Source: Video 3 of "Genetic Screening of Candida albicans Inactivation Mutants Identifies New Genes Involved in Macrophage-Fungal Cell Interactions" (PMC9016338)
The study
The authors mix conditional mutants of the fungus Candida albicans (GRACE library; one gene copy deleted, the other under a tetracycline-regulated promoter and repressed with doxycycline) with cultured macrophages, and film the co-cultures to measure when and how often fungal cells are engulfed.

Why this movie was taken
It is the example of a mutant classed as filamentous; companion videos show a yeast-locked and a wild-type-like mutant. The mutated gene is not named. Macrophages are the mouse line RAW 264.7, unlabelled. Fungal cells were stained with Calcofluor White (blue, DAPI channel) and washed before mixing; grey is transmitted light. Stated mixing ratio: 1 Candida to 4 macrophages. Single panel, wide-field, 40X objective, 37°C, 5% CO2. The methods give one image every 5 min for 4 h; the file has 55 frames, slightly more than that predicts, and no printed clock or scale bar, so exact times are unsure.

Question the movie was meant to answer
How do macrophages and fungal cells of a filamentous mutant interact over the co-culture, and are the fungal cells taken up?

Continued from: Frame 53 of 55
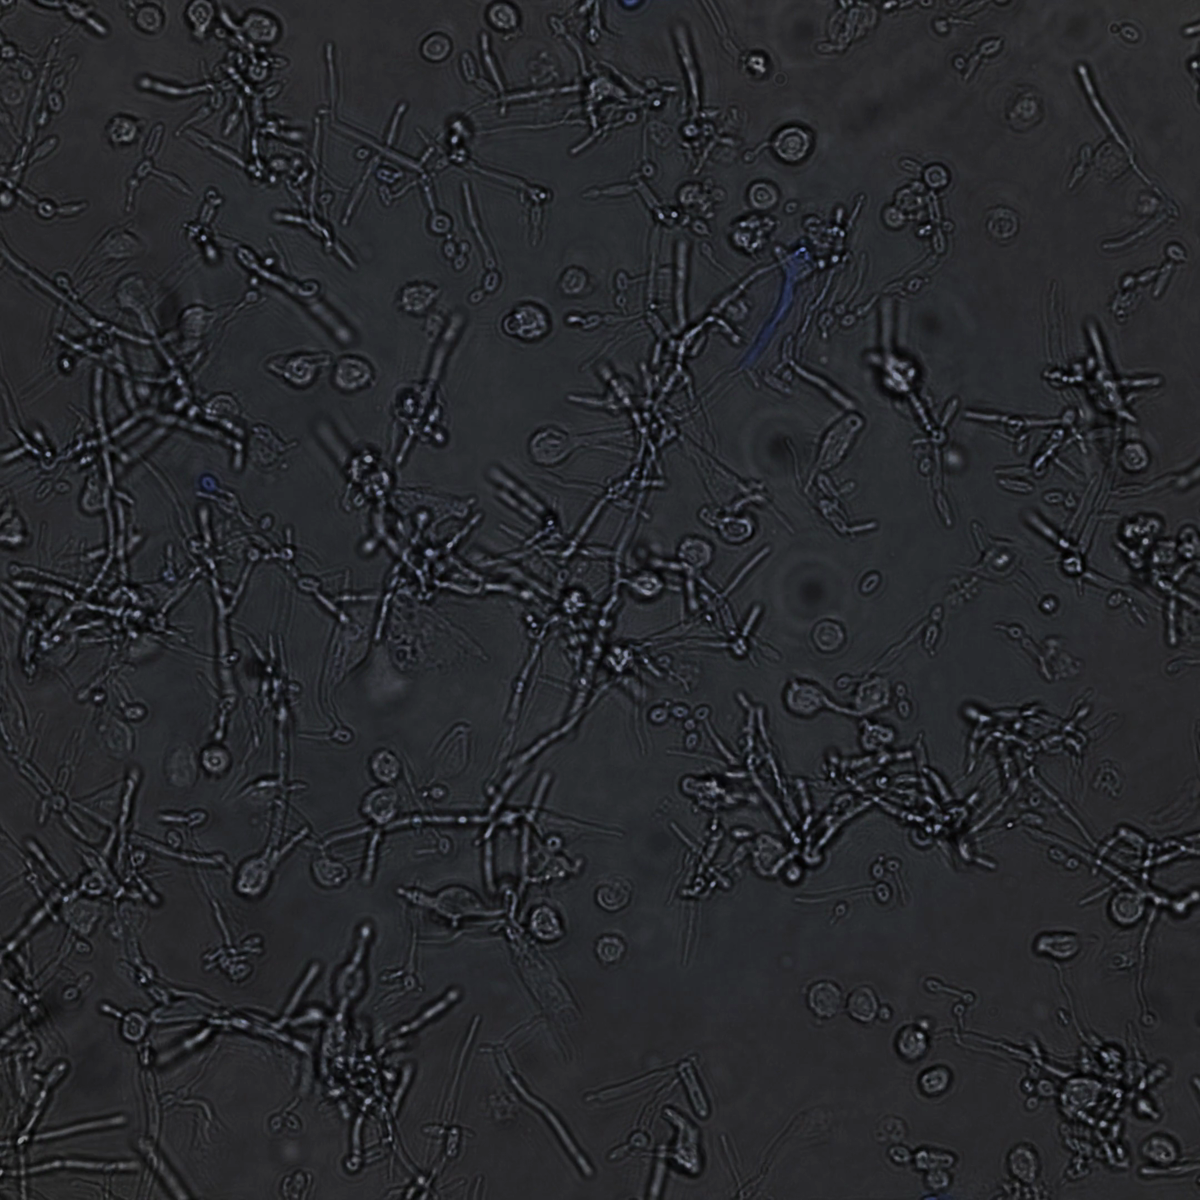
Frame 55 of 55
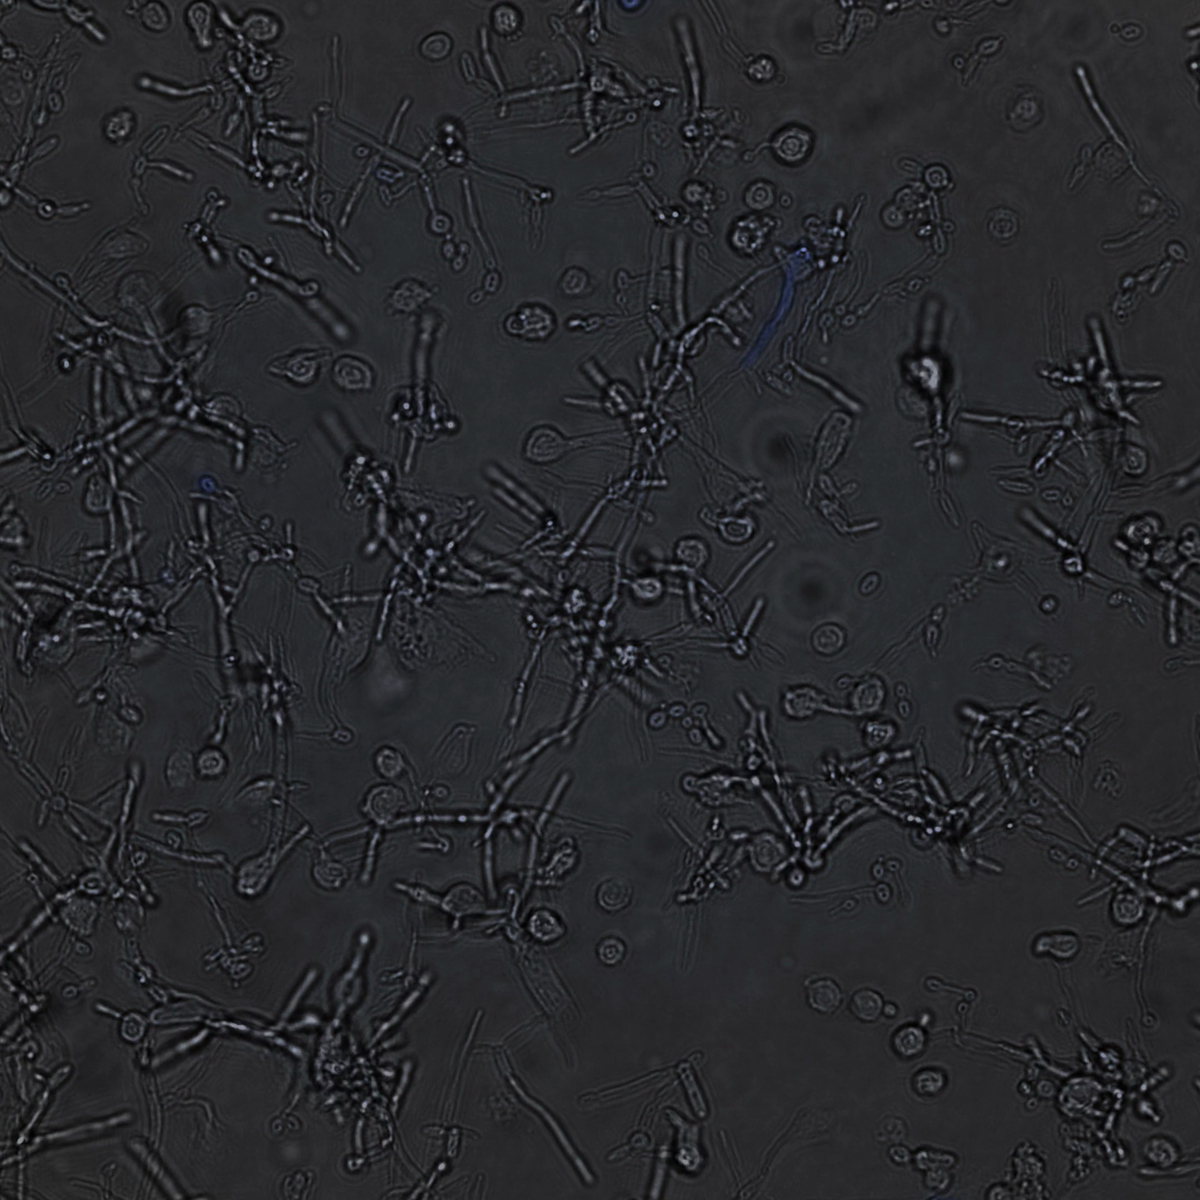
The macrophages are still pulling on fungal pieces at the end, without visibly completing uptake of a long filament. Toward the upper right, a compact cell-fungus cluster swings steadily over both intervals, bringing its stalk nearly upright above the mother cell. Macrophage traction is probable, but passive tipping is possible, and its growing brightness could come from tilting out of focus rather than tighter wrapping.

Left of centre, the straight rod also finishes its pivot to upright. The lemon-shaped macrophage narrows and seems to draw slightly back from the filament tip, while the tethered pair nearby stays linked. Near the bottom edge, right of centre, a smooth oval cell becomes coarse and clustered by frame 54, possibly blebbing like the grape-like macrophage; death is unproven. The tube from the bulb on the sleeved filament persists, and the macrophage that probably took a yeast still holds an inner body.

No long filament is clearly enclosed at the end. The movie supports frequent, reversible contact and partial coverage of long filaments, a few probable uptakes of yeast-form cells or short pieces, and continued fungal growth out of those contacts. Shape probably limits closure, but wide-field images cannot prove enclosure.

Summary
Macrophages bind fungal wall through receptors and push membrane along it with actin; uptake succeeds only if that membrane closes. Here *Candida* was already filamentous at frame 1, with some yeast-form cells. At a nominal 5 min per frame (exact times unsure), macrophages had spread along filaments by frame 8 (~35 min), one closing over a long filament's mother-cell end. Between frames 8 and 9 (~35–40 min) another left the same filament's far tip carrying a short germinated cell, and at frames 16–17 (~75–80 min) a macrophage probably swallowed a budded yeast. Long filaments were instead gripped, turned and released, probably by actomyosin traction, although drift or tipping could explain some movements. From about frames 19–24 (~90–115 min) a macrophage beside a left-centre clump became lobed and grape-like, suggesting injury. Fungal growth continued: a yeast germinated at about frame 8 and its tube reached a macrophage by frame 26, a chain emerged as its macrophage thinned (frames 34–38), and a tube grew from the sleeved mother cell (frames 45–55). From about frame 49 (~240 min) fungal arms met or overlapped neighbours. At frame 55 (~270 min nominal) branched networks occupied much of the field.

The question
The movie answers partly. Interaction is clear: macrophages contact filaments early, spread along them (frame 8), reposition clumps (frames 16–17) and often lose their grip. No long filament was clearly enclosed; the best case was a closed-looking bulb over one mother cell whose shaft stayed largely bare. Small targets fared differently: a budded yeast (frames 16–17), a short germinated cell (frames 8–9) and a tube inside a macrophage right of centre (frames 21–34) are probable uptakes, though overlap in depth is not excluded. This fits other work, where engulfment is slower for hyphae than yeast and markedly impaired above 20 µm (PMC3305454). Calcofluor cannot settle it here, because it is weak after frame 1 and the whole channel flickers; in the wild-type-like companion movie, by contrast, Calcofluor-bright bodies are visible inside macrophages. One mutant movie cannot prove that shape is the cause.

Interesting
1. Holding may slow growth without stopping it. A peg on the sleeved filament, present at frame 1, stays about the same length until roughly frame 38, while a free germ tube passes four mother-cell lengths in frames 8–26. Yet arms grow on another macrophage-held filament, and a tube leaves the sleeved mother cell at frames 45–55. Elsewhere, partly engulfed hyphae extended at about half the free rate (PMC5897098). I am confident of the lengths, less that holding is the cause, since a peg may be idle. Macrophage membrane dye and confocal tracking could compare covered with bare tips.

2. One macrophage becomes knobbly by frame 19 and grape-like by frames 23–24, with fungal arms outside it, and another coarsens by frame 54. Contact might injure macrophages without complete uptake, perhaps through the hyphal toxin candidalysin, which lyses mononuclear phagocytes (PMC6189146). The shape change is clear; death and cause are not. Propidium iodide and annexin V, macrophage-only controls and a candidalysin-null strain would test this.

3. A strand near the upper clump and a small body at left keep the strongest Calcofluor signal from frame 2 to 55 while most fungi are dim. They may be dead, non-growing or unusually chitin-exposed; debris is possible. Confidence is low. Restaining with a viability dye and tracking growth would help.

